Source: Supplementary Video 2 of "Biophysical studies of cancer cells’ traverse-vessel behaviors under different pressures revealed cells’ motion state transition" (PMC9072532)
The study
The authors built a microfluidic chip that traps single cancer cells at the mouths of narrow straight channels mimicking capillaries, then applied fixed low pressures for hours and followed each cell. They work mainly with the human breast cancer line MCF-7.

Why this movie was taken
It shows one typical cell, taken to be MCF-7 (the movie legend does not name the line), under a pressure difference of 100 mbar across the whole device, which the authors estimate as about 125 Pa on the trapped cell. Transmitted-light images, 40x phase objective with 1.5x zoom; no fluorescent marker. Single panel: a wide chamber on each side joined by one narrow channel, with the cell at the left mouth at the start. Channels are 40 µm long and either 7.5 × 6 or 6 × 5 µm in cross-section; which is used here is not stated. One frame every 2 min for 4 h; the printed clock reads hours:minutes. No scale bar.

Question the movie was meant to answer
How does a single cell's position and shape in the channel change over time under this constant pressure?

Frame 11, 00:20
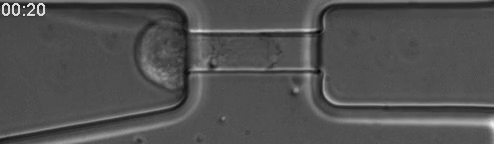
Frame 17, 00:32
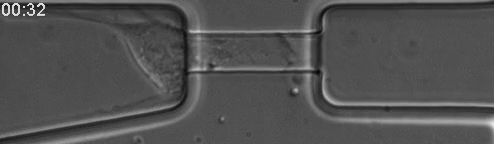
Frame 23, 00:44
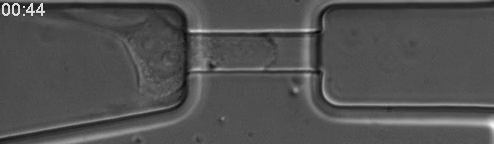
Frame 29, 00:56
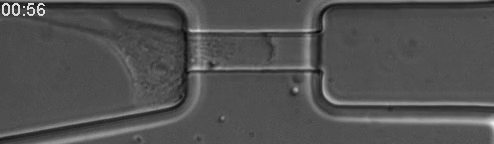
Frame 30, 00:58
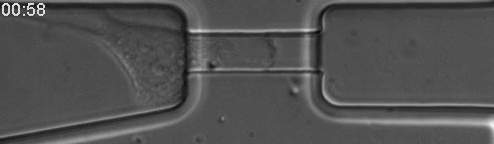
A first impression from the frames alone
The cell switches from rounded dome to flat, spread wedge within about 6 min, and its tongue reverses soon afterwards. Seen: at 00:26 the body is still a thick dome with a strong phase rim. By 00:32 the rim is gone, the body is a low wedge with a nearly straight free edge, and the nucleus starts to be readable. The tongue peaks near three-quarters of the channel at about 00:32-00:36, then retreats to about 60% by 00:50. Established: passive viscoelastic aspiration under constant load should not reverse. Inference: the cell may change mechanical state from an aspirated droplet to an adherent, contractile body, and the change, more than the load, may end entry. This would mean that cells which attach before crossing become arrested. A fall in the pressure acting on the cell could explain the retreat but not the directed spreading.

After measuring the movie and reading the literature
Trapped cancer cell flattens, then its tongue slips back
In one cell, the part outside a narrow channel loses its rounded shape over about 12 minutes while its leading tongue stops advancing and then slips back partway; the source paper already shows this cell and explains it as a switch from liquid drop to attached, crawling cell.

No test here can show cause: that needs a pressure log, a contractility inhibitor and many cells. What follows is one cell at 100 mbar, with one flattening, one early retreat and one re-advance.

The cell first behaves like a drop entering a pipette: a bright-rimmed dome outside, a lengthening tongue inside. From about 00:26 the dome becomes a thin wedge with a straight edge. Rim contrast falls from 78 to 37; the loss is 13% complete at 00:26, 62% at 00:30 and 94% at 00:38. The event is real but takes about 12 minutes, not 6. Drift and brightness are steady and fixed features look unchanged. The tongue sits at its maximum, 0.76-0.78 of the channel, from 00:26 to 00:36, then slips to 0.63 by 00:50. The stall overlaps the flattening; only the retreat follows it.

Several measurements go against a clean switch that ends entry. A process on the chamber wall is present by 00:14, yet the tongue advances for more than ten minutes more. The tongue re-advances to 0.70 by 01:00 while the cell is still flat. I first took the detachment of that process to explain the re-advance, but most of the gain came before the process began to withdraw. Tongue position and body extent are inversely related from 00:26 to 01:58 (-0.50), but once the flattening itself is left out the relation is no stronger than chance shifts give.

The likeliest cause is ordinary spreading on the glass. Cells had roughly 25 minutes of loading and rest before recording, and loss of the lens-like edge is a published marker of the onset of spreading (PMC6369430). Whether spreading pulled the tongue back, or both simply followed attachment, is untested. A pressure change is not excluded. The 200 mbar movie shows one cell that stays rounded and passes within about 45 minutes: consistent, but at another pressure.

The source paper already contains the finding. Figure 1F is this cell, with the 30-minute wedge and a length curve peaking near 30 minutes and falling by about 48. Its central claim is a change from droplet to adhesion/migration state, with adhesion drag and random active forces in the model and support from vinculin staining and a PEG coating (supplementary images could not be opened). What remains is per-cell timing of flattening against reversal, which the authors could score across their recorded cells.

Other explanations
1. Pressure fall or leak at 00:34-00:50 (about 10%): for, no readout; against, passive relaxation would not give directed spreading or wall processes. A pressure recovery could give the 00:54-01:00 re-advance, so that re-advance does not exclude it.
2. Spreading and retreat are separate consequences of the same adhesion clock, or the tongue front has its own dynamics (about 40%, within the adhesion family): for, no moment-to-moment coupling after flattening and re-advance in the flat state; against, close overlap in time.
3. Cytoplasm redistributing upstream without contractility (about 25%, not exclusive): for, inverse relation in 00:26-01:58; against, it disappears from 00:34 on, and volume cannot be measured in 2D.
4. Focus or display artefact (<3%): stable fixed features and background.
5. Injury or lysis (<3%): the cell keeps extending and retracting for 3.5 h (supplied sheets).
6. A second cell supplies the wall streak (about 10% for the streak only): it merges with the body and is drawn back at 01:02-01:10, so it is probably this cell's process.

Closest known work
Nearest: PMC9072532 (source, opened): same cell, curve and interpretation, plus PEG and vinculin tests. Left as new: only the per-cell timing, in one cell.
PMC6369430 (opened): 3T3 and endothelial cells on open substrates; onset of spreading scored by loss of the sharp edge and lensing effect, with several cells responding by 15 min. Same optical event; no confinement or pressure.
PMC8130729 (opened): glioblastoma cells at or in 5 x 5 µm channels under aspiration; stationary cells adhered outside the mouth respond passively, with cytoplasm flow suggested from floor to tongue. Same geometry; 30-s loads, and its retraction follows pressure release. It speaks against assuming that adhesion outside the mouth means active resistance.
PMC10196185, PMC11208511 (search results only, not opened): background.

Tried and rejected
Threshold tongue front: saturated by the exit halo in frames 14-18; replaced by path tracking. Texture-area footprint: too noisy. Automatic fronts in Movie S1: hit the exit halo in many frames. Flattening as a clean trigger before the stall: rejected, they overlap. Detachment of the upstream process as the cause of the re-advance: my first draft leaned on this; a check shows most of the re-advance came first, so it is withdrawn as evidence. Correlation of tongue with body extent as proof of coupling: fails shift tests after 00:34. In a check two smoothed-change tests starting at 00:12 returned nan (missing early frames) and are not used; a tongue-process correlation at 02:00-03:26 (-0.50, 0% of shifts) is not used because the process had gone, so that signal is near background and partly a different late structure.

